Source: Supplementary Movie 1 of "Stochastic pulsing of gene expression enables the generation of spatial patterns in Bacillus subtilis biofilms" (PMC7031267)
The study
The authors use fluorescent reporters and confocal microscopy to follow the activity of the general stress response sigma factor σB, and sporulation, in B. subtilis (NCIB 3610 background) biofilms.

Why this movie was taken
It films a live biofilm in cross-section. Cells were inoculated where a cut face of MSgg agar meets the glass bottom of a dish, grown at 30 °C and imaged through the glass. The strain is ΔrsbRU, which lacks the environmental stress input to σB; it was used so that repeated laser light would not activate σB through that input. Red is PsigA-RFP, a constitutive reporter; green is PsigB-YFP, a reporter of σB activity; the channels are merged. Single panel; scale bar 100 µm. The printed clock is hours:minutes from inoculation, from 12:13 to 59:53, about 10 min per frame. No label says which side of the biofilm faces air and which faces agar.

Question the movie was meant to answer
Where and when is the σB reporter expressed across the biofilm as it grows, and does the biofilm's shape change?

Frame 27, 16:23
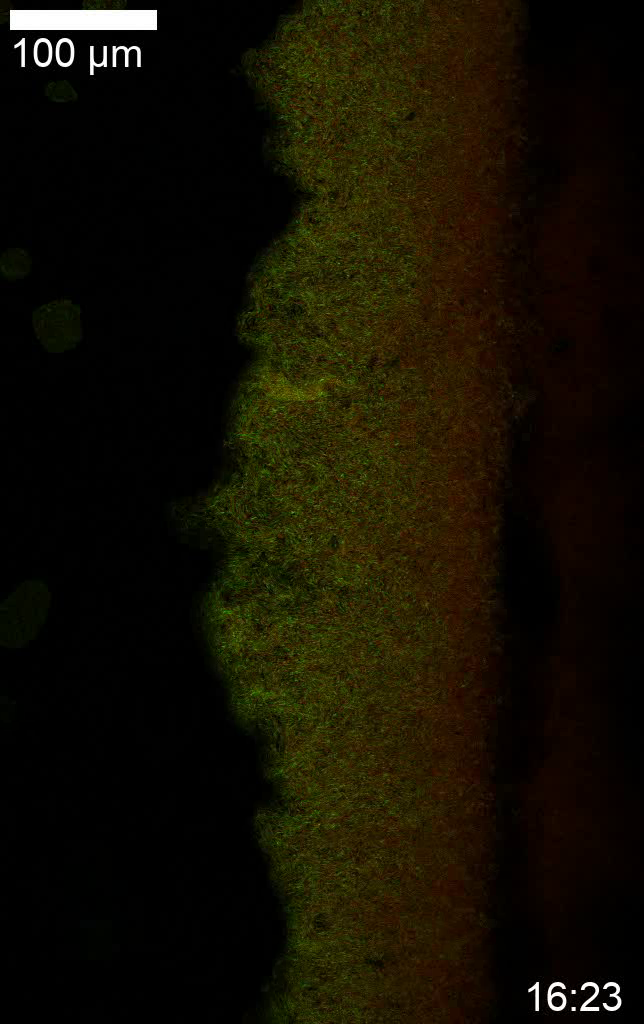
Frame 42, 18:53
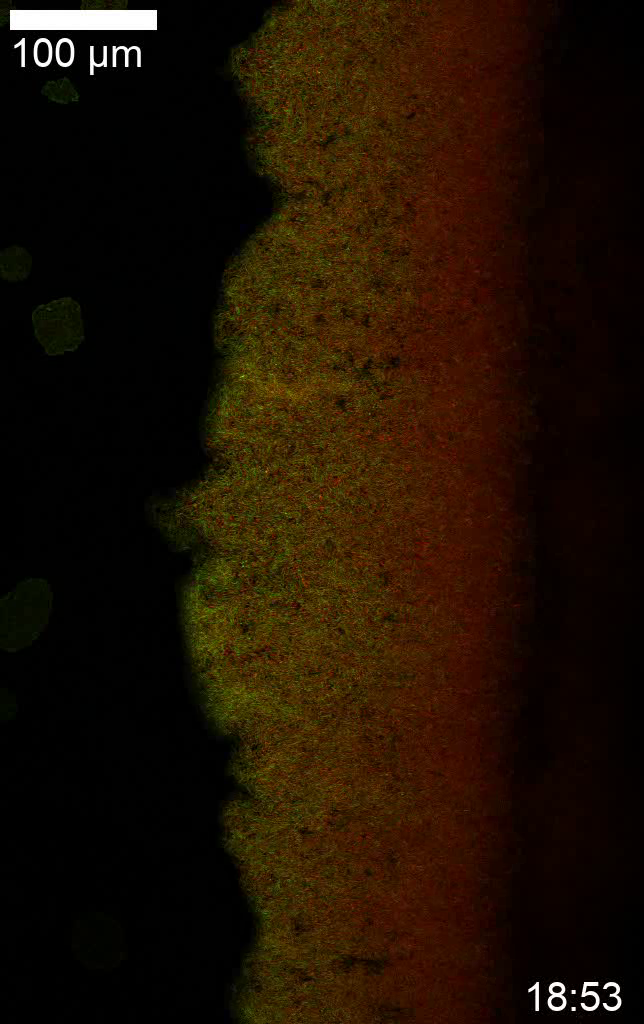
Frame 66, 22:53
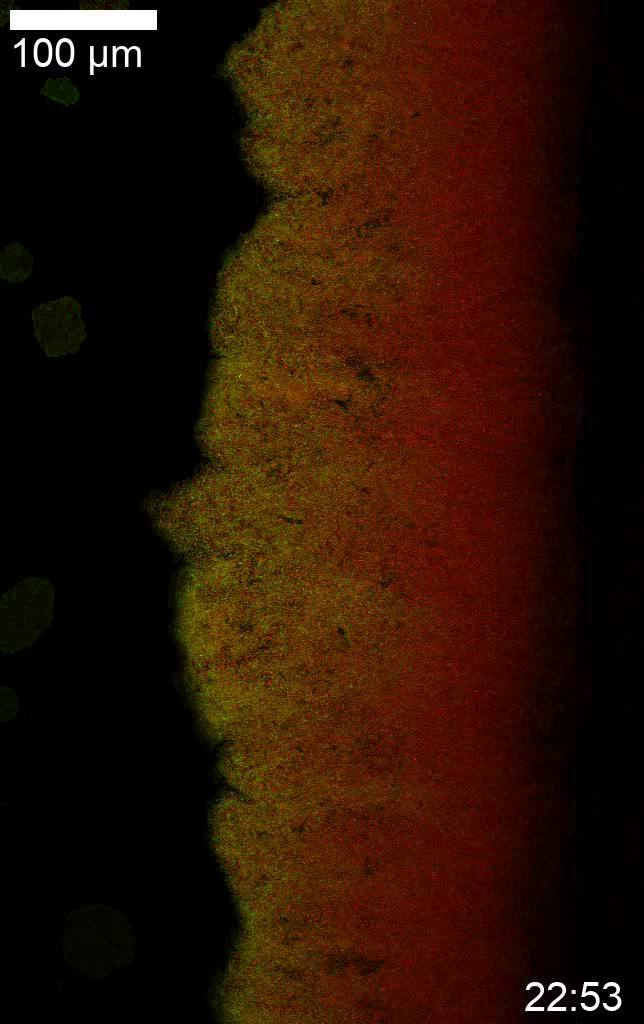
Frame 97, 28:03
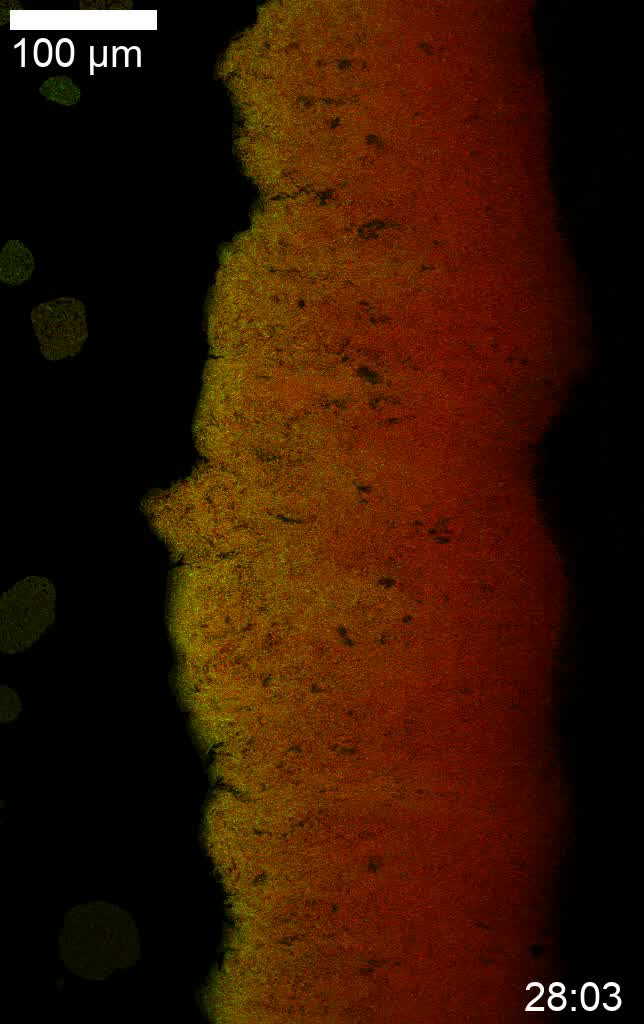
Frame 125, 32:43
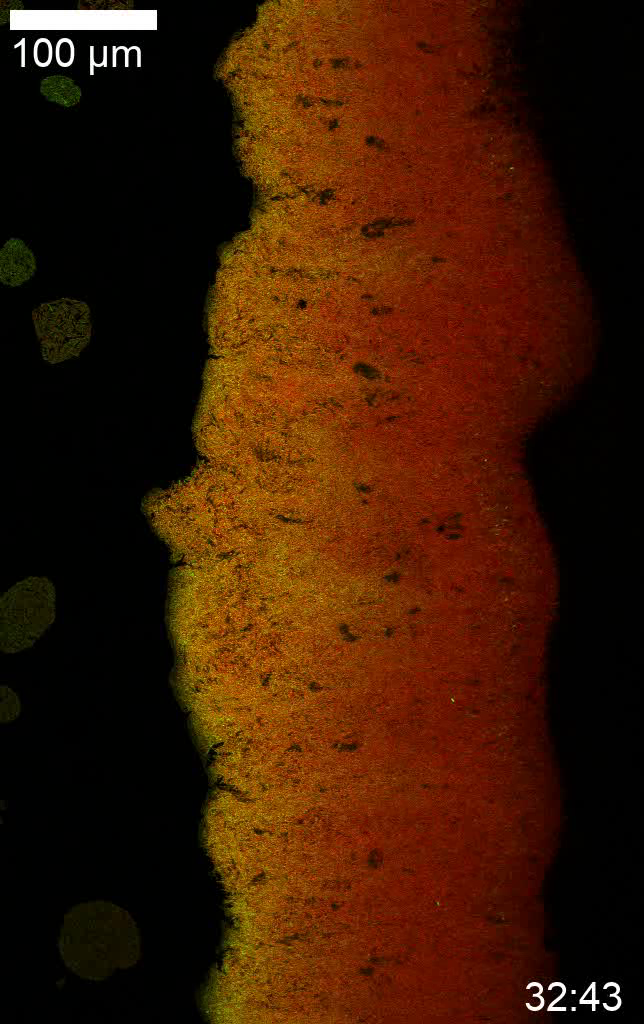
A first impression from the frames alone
The RFP-rich zone is also the blurred zone, so the reporter boundary may partly be a glass-contact or optical boundary. Seen: cells of the lobed half look crisp and granular throughout, whereas the RFP-rich zone is smooth-textured, most clearly early near the smooth margin and again from about 53:00. The texture change roughly follows the ratio change. The early haze beyond the smooth margin is also RFP-dominated. Established: longer wavelengths scatter less, and the two channels can differ in optical sectioning. Inference: cells lifted from the glass, or viewed through other material, could look RFP-rich without lower σB output. The crispness and ratio could instead share a biological cause, such as gap-forming starved cells on one side and dense growing cells on the other. This affects the main reading of the movie.

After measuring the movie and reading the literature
Blur is unlikely to explain the red zone
In this one filmed biofilm the agar-side half is smoother as well as redder, but much of the smoothness can come from video compression, and equally sharp patches near the agar are still about twice as red as patches near the air, so blur is unlikely to be the main cause of the stress-reporter boundary.

The first reader noticed that the red half of this B. subtilis biofilm is also its smooth half, and asked whether the sigma-B boundary could be partly optical. The test that would settle it, a z-stack with reflection in a two-colour PsigA strain grown on glass, cannot be run here. What follows is one movie, one biofilm.

The association is real: red texture falls as the red/green ratio rises in 13 of 13 frames. But sharpness and ratio are not one boundary. Later the agar-side margin regains texture (0.044 at frame 124, 0.066 at 208-222) while its ratio stays at 4.1-5.1, and crisp single cells are visible there. The file also exaggerates smoothness: reddening the crisp zone and re-encoding it lowers texture from 0.137 to about 0.08, or 0.06 at very harsh settings; the real zone reads 0.04. Some true loss of sharpness remains.

Two measurements argue that blur does not set the ratio. Tiles of equal texture (0.045-0.060) are 1.7-3.3 times redder in the deepest quarter than in the air-side half in 11 of 11 frames, and depth explains 83-90% of ratio variance, with texture adding at most 0.05. Over a stretch where green falls by a third to nearly two thirds, red hardly falls in 7 of 8 frames; scattering should have reduced it too, unless RFP rises with depth.

Several measurements go the other way. In the blurriest tiles the ratio gap shrinks late (4.36 against 5.22 at frame 258), and texture alone then explains 80% of the variance. Texture and ratio move together over time at fixed positions. In Movie 3 the ratio gradient is present in 9 of 9 frames, but texture is flat against it in only 2. The early haze is redder than its neighbour, though it began near neutral.

The paper adds independent support. Thin cryosections show the top-peaked gradient, nearly lost without RsbQP. A strain with both colours under PsigA stays yellow into its smooth basal strip, although dim lumps beyond it look browner. Oxygen-limited maturation would act in the opposite direction if this RFP behaves like mCherry in E. coli.

My reading is that reporter output declines away from air (labelled in Supp Fig 1C), while sharpness declines through compression, focus and perhaps cell packing. The decline is measured; its optical share is not. Modest optical reddening in dim margins remains possible. Why this film's gradient extends to about 160 um when cryosections flatten near 50 um is open.

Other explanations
Optical / glass-contact boundary as the main cause: about 10%. For: 13 of 13 frames correlate, stronger late coupling, haze redder than its neighbour, brownish lumps in Supp Fig 4C. Against: matched-texture test 11 of 11, flat red plateau 7 of 8, cryosections and RsbQP dependence.
Optics as a minor contributor in the dim margin and haze: about 45%; compatible with the best explanation and not separable without z-stacks.
Codec as the only cause of smoothness: about 10%. For: re-encoding reproduces much of the loss, blocks visible. Against: coarse texture also falls, and the real strip (0.040) is below the harshest re-encoding (0.059).
Oxygen-limited maturation: under 5%. In E. coli biofilms mCherry saturates before GFP, which would make an anoxic base less red; PydbS-YFP and PsigA-YFP are reported uniform.
Shared biology (gappy cells at the top, dense at the base): about 60% as a contributor to texture, untested. Air-side texture at x=260 rises 0.076 to 0.137 from frames 124 to 258 as R/G falls 1.82 to 1.15; gaps appear near the top in Fig 4c.

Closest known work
Nearest: PMC7031267 (opened, the source): same reporters, same gradient, cryosection and same-promoter two-colour controls; does not compare sharpness with ratio. What is left as new is only this comparison, a technical check on one movie.
PMC13540261 (opened): red/green ratio rises with depth in brain two-photon imaging, bias up to about 100% at about 400 um. Same artefact class; differs because there depth is along the optical axis in absorbing tissue, here distance is lateral along the glass.
PMC6037777 (opened): GFP and mCherry distorted by oxygen shortage in E. coli biofilms, mCherry first; different cause.
PMC7522486, PMC8609973, PMC10623331: search results only, not opened.

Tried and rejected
Green texture as sharpness: rho changes sign across frames, plausibly noise in dim green. Simple texture-ratio correlation as evidence of cause: confounded by depth and codec. Partial correlation given x (-0.07 to -0.52): remains negative in all 13 frames, so some link survives position; replaced by depth relative to film edges. JPEG is only a stand-in for the MPEG quantiser. Figure files were not in the sandbox, so Fig 4c and Supp Fig 4 were read by eye. The attenuation bound fails if RFP expression rises with depth and masks a loss. Movie 3 as a clean decoupling was narrowed: only 2 of 9 frames are flat.

